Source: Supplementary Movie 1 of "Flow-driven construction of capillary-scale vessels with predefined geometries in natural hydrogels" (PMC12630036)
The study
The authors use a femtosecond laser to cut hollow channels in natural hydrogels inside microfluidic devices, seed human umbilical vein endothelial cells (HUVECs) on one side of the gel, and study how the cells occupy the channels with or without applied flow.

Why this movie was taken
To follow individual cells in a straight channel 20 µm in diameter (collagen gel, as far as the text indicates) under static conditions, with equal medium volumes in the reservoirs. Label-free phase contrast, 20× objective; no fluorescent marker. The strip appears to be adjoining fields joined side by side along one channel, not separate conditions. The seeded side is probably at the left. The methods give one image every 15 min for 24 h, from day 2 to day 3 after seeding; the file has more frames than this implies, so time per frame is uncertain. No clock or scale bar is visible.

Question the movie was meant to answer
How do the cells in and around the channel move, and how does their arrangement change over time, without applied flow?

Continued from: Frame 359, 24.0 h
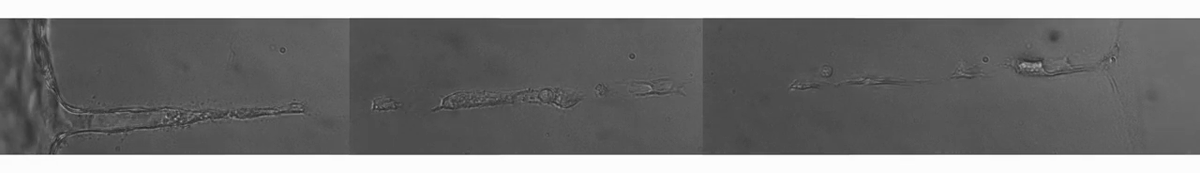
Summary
HUVECs use the precut channel as a track: protrusions follow its walls, granular bodies move up behind, and rears release. Traction, rear contraction and cell-cell contact probably set whether neighbours travel together. At 0.0 h they form a nearly continuous file along about half the channel. A granular cell behind the front then closes up on flatter, stationary cells ahead, lies beside one of them by about 4.0 h and passes it by 5.7 h, taking the lead. This leader advances until about 7.7 h, rounds, stalls, and repolarises by 10.8 h. It later crawls away, losing its link by 15.6 h and again by 18.6 h after a brief reconnection. Behind it, links form and fail repeatedly; the overtaken cell stays anchored while slender pieces leave its front, the file breaks into several pieces from 17.3 h, and the rear join parts at 21.5 h. By 23.1 h the leader's process reaches the opposite gel face. Its body ends nearly thirty channel widths (about 0.6 mm) beyond its starting position, while the crowded strand near the mouth has moved far less. Cells therefore disperse forward faster than replacements arrive.

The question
The movie answers this partly. Without applied flow, the cells move mainly away from the seeded side, intermittently and unequally, by wall-guided protrusion and rear retraction, with overtaking and some backward reaching. Their arrangement changes from a nearly continuous file (0.0 h), through thinly linked groups (6.8 and 13.8 h), to separated pieces (18.9 and 24.0 h). Around the mouth, cells rearrange, but no cell body is clearly seen entering. In aortic sprouts, branches cut off from their basal cell sheet showed that forward growth needs a constant supply of immigrating cells (PMC6594931), so poor supply is a plausible cause of the break-up here. Cell number, divisions, junctions and lumen continuity remain unresolved. The file holds 86 distinct images, each repeated about four times; at 15 min per image they would span about 21 h rather than 24 h, so speeds are approximate. Adjoining fields overlap by about one channel width at the far join, where a crossing cell appears twice. A companion movie of another channel, whose condition is not labelled, keeps a densely filled strand with only short gaps to the far face, so break-up is not inevitable; one channel cannot show that absent flow caused it, and residual flow was not measured.

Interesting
1. The leader at the end was not the front cell at the start. Confidence is moderate, because the outlines overlap between about 2 and 4 h. Sprouting endothelial cells elsewhere overtake one another even at the tip (PMC6594931). Mosaic nuclear labels would confirm it in a precut channel.

2. The leader rounds for about two hours, forms two unequal lobes by 10.1 h, then respreads and migrates. Mitosis is plausible, with moderate-to-low confidence; reversible contraction or blebbing could look similar. H2B-GFP with membrane imaging would distinguish them.

3. Clear, smooth-bordered compartments grow and collapse, one persisting from about 12.7 h to 18.9 h. Unstable intercellular spaces, large vacuoles or failed early lumens are possible. I am confident that they are transient, but not of their identity. Confocal membrane imaging, podocalyxin staining and perfused dextran could test enclosure, polarity and connectivity.

4. Slender or small pieces separate from about 15 h and several crawl. A round body that trailed the leader from 14.7 h, probably the same one throughout, is left behind and stays still from about 19 h. Small cells, motile cytoplasmic fragments and inert remnants all fit; confidence in any single origin is low. Nuclear and membrane labels would identify them, and VE-cadherin-GFP with mild myosin inhibition could test whether tension breaks the joins.

